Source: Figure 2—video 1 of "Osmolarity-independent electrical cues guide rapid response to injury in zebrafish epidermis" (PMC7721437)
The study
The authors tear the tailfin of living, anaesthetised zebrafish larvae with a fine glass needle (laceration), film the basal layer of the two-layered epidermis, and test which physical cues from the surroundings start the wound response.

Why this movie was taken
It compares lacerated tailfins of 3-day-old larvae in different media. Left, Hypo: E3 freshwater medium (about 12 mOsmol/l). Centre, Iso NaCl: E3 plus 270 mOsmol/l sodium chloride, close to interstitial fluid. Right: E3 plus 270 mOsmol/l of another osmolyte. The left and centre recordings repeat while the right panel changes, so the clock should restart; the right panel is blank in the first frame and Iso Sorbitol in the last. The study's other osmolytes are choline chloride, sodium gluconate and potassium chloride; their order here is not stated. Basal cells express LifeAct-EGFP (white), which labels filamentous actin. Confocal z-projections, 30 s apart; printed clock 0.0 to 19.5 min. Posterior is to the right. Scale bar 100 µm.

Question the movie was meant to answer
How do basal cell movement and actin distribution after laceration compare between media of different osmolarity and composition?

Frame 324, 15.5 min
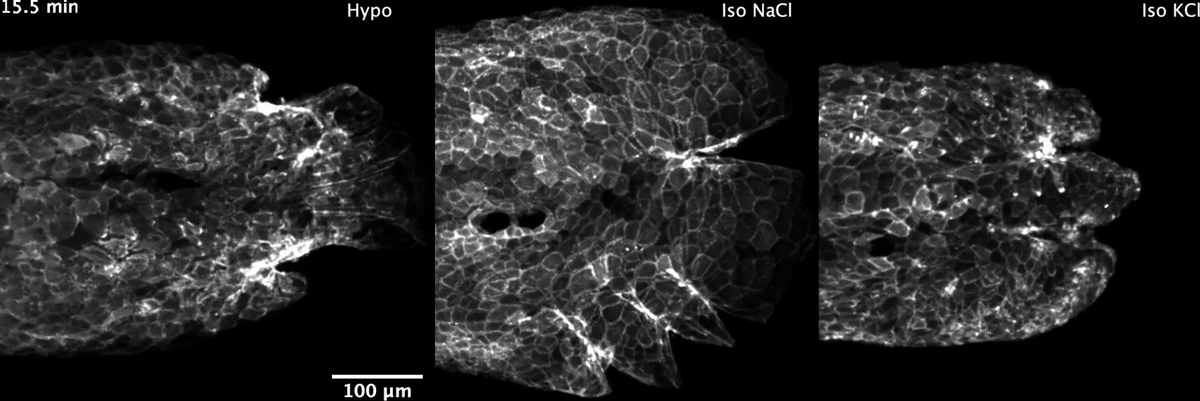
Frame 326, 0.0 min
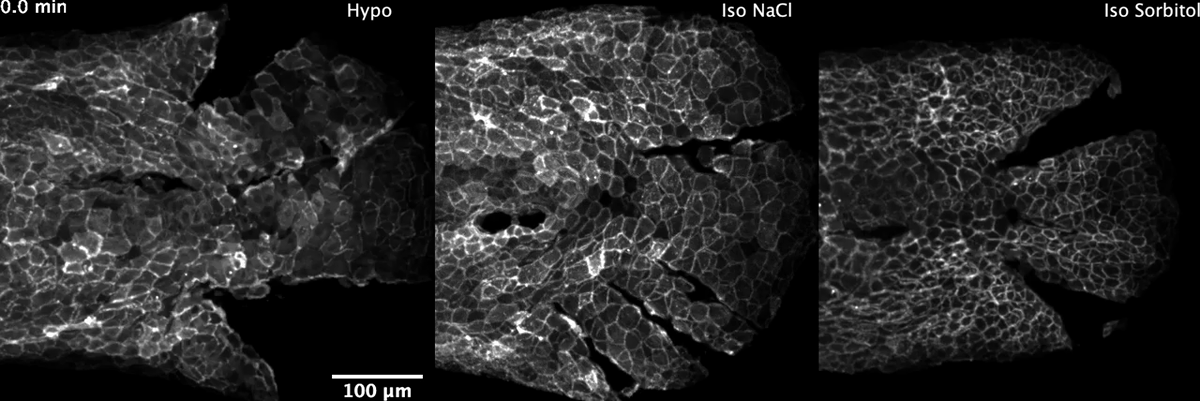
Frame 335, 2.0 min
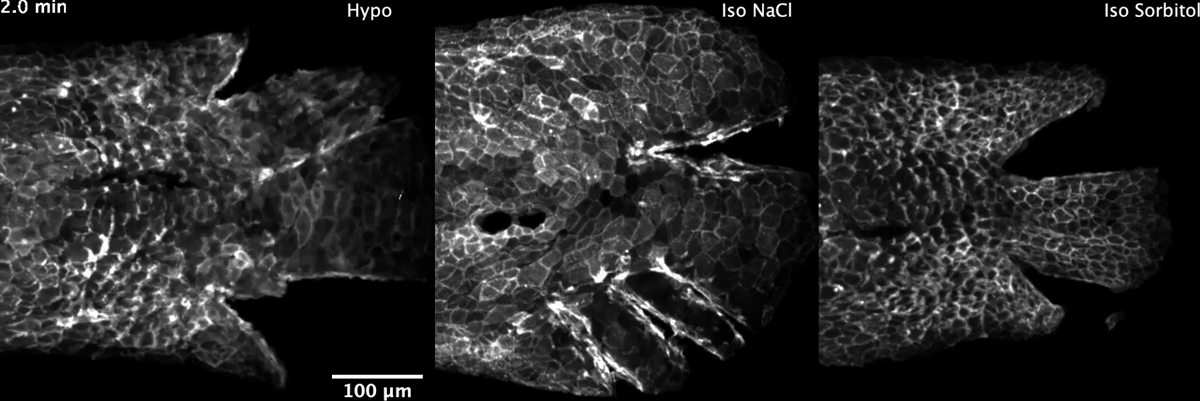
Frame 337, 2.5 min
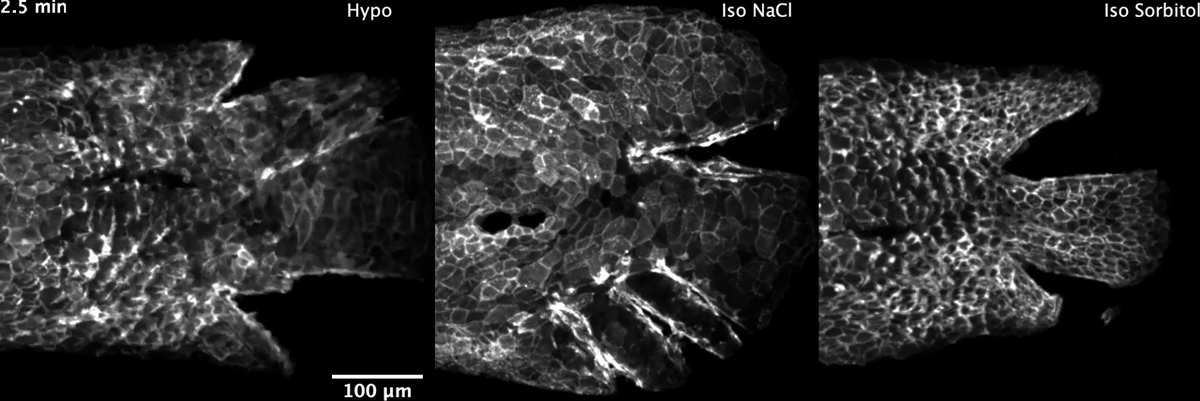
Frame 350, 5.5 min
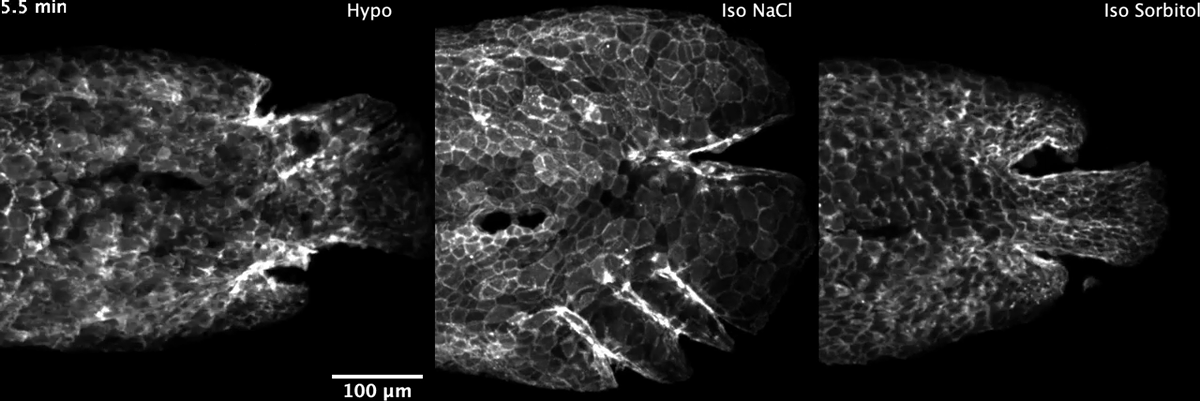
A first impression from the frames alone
The F-actin response appears in reverse spatial order: distant cells first in the mobilising media, wound edge first in NaCl. In fresh water at 1-2 min, the brightest F-actin arcs and streaks lie well headward of the notches while the torn edges carry only weak signal. Dense edge F-actin builds later, at about 3.5-5.5 min. In sorbitol the cross-tail arc rows are strong at 2-3 min and cells at the gash bases still have fairly closed outlines; the dense foci appear between 5.5 and 8.5 min. In NaCl the torn edges are lined by 0.5 min and distant cells never follow. A substance diffusing from the tear would be expected to act at the edge first. A nearly instantaneous tissue-wide cue, such as an electrical one, could polarise distant cells before the edge organises. Alternatively, the ion imbalance may actively delay edge F-actin, or near-wound cells may be damaged or already past their response. The order is seen; the mechanism is inference.

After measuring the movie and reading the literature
Distant-before-edge actin order is not resolved
In torn zebrafish tailfins the brightest early actin often lies far from the tear, but when tissue was followed by distance, none of seven wounds outside salt medium showed distant cells clearly brightening before the wound edge, and three clearly brightened at the edge first.

The tests the claim most needs cannot be run: filming through the moment of wounding, several fish per medium, and a viability dye. The one that can, whether distant tissue gains F-actin before the edge, came out against it. In seven wounds outside salt medium, one fish each, none shows distant-first brightening with a confidence interval excluding zero, three are edge-first (choline, KCl, a second freshwater laceration), and four are unresolved. Those four, including fresh water and sorbitol, all lean slightly distant-first, so a small lag is not excluded.

The visual impression in fresh water has a real basis. At 1-3 min the brightest streaks lie well headward of the notches, and the seam along the tear thickens later. Cells 100-130 µm away peak at 2-2.5 min and fade by 5 min, while the margin keeps brightening to at least 8 min. That is an order of peaks, not of starts. The late part is mainly the torn flaps; attached skin at the notches is already 1.15-fold brighter at 0.5 min. Its lead over distant tissue is marginal at 0.5 min and unresolved afterwards.

Within attached skin, delay grows with distance in fresh water (1.16 min per 100 µm) and choline (0.75), but not in sorbitol. In KCl the far tissue brightens as much as the near, and in the second laceration fish cells beyond 75 µm do not brighten. An outward wave therefore does not describe every wound.

Sorbitol carries an artefact: the panel brightens by about 30% at 2.5 min and flickers at 4 and 5 min, as the Methods acknowledge for some recordings. After correction, edge and distance rise together.

In salt, the edge brightens at once and distant cells stay flat; the paper says so.

My reading, about 65% likely for the fresh-water fish, is a transient brightening that reaches farther cells later, plus a separate, sustained edge lining. The paper already plots the matching wave in cell speed. What is seen is brightness over time and distance; polarity was not measured, and all causes are untested. Because filming resumed after a 30 s-1 min wounding procedure, an earlier edge response may be missing. An instant electrical cue is not needed for a reversal that is not resolved, though simultaneous onset in sorbitol or KCl would not contradict one.

The nearest papers opened are the source and Fister 2024. What is left as new is small: distance-resolved actin timing in single animals, with no resolved reversal.

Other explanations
Edge or flap cells stretched or damaged and slow: for, freshwater flaps lag, and the paper excludes about one cell diameter as directly damaged; against, choline flaps respond fast (1.38 at 1 min) and the NaCl edge assembles at once. No viability marker, untested. About 35% as a contributor.
Edge cells past their response before filming: for, speed near the tear is highest in the first interval in fresh water and transection, and filming resumed after a 30 s-1 min procedure; gaping may add to that speed; untestable without the missing minute. About 35% as a contributor.
Instant tissue-wide (electrical) cue: for, sorbitol shows no delay and KCl distant tissue rises together with near; against, delay grows with distance in fresh water and choline. Without electrical measurement in this movie, untested. About 10-15% as cause of a reversed order; simultaneous onset in some media is not excluded.
Ion imbalance delays edge actin: against, choline and KCl edges lead. One fish per medium. About 10%.
Illumination flicker: contributes in sorbitol (Methods report flicker). In KCl the tissue beyond 200 µm drifts up to 1.29, brightness or biology undecided; edge-first survives correction (+0.08 [+0.02,+0.15] at 1.5 min).

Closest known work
PMC7721437 (source, opened): same fish and media; outward speed wave, distant polarised actin, NaCl response confined to the wound vicinity. Left as new: only the distance-resolved LifeAct timing, which does not resolve a reversal.
PMC11361710 (Fister 2024, opened as passages): basal keratinocyte lamellipodia and tissue movement after burns; after transection the edge contracts and distal cells stay relatively stationary. No medium-by-distance actin order in the passages read.
PMC11023313 (search opening only): isotonic medium and burns.
Gault 2014 (known only through the source text; not opened): basal migration and superficial purse-string within seconds, osmotic surveillance.

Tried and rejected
Gradient-skew polarity index: too noisy, so polarity itself was not measured, only brightness. Detached debris as sorbitol reference: box empty after 2 min; tissue >200 µm away used instead, which can remove a genuine far rise. Pooled bins mix flaps with headward tissue. The wider statement that attached skin generally responds edge-first was narrowed: after the direct difference test it holds clearly in choline, KCl and the laceration fish, marginally at 0.5 min in fresh water, not in sorbitol or gluconate. Cannot be run: several fish per medium, the moment of wounding, viability. Limits: CIs are within one fish, 8-bit contrast-set video, optical flow not checked against manual tracks, edge windows include empty background, transection used only before its brightness drop at about 8 min.

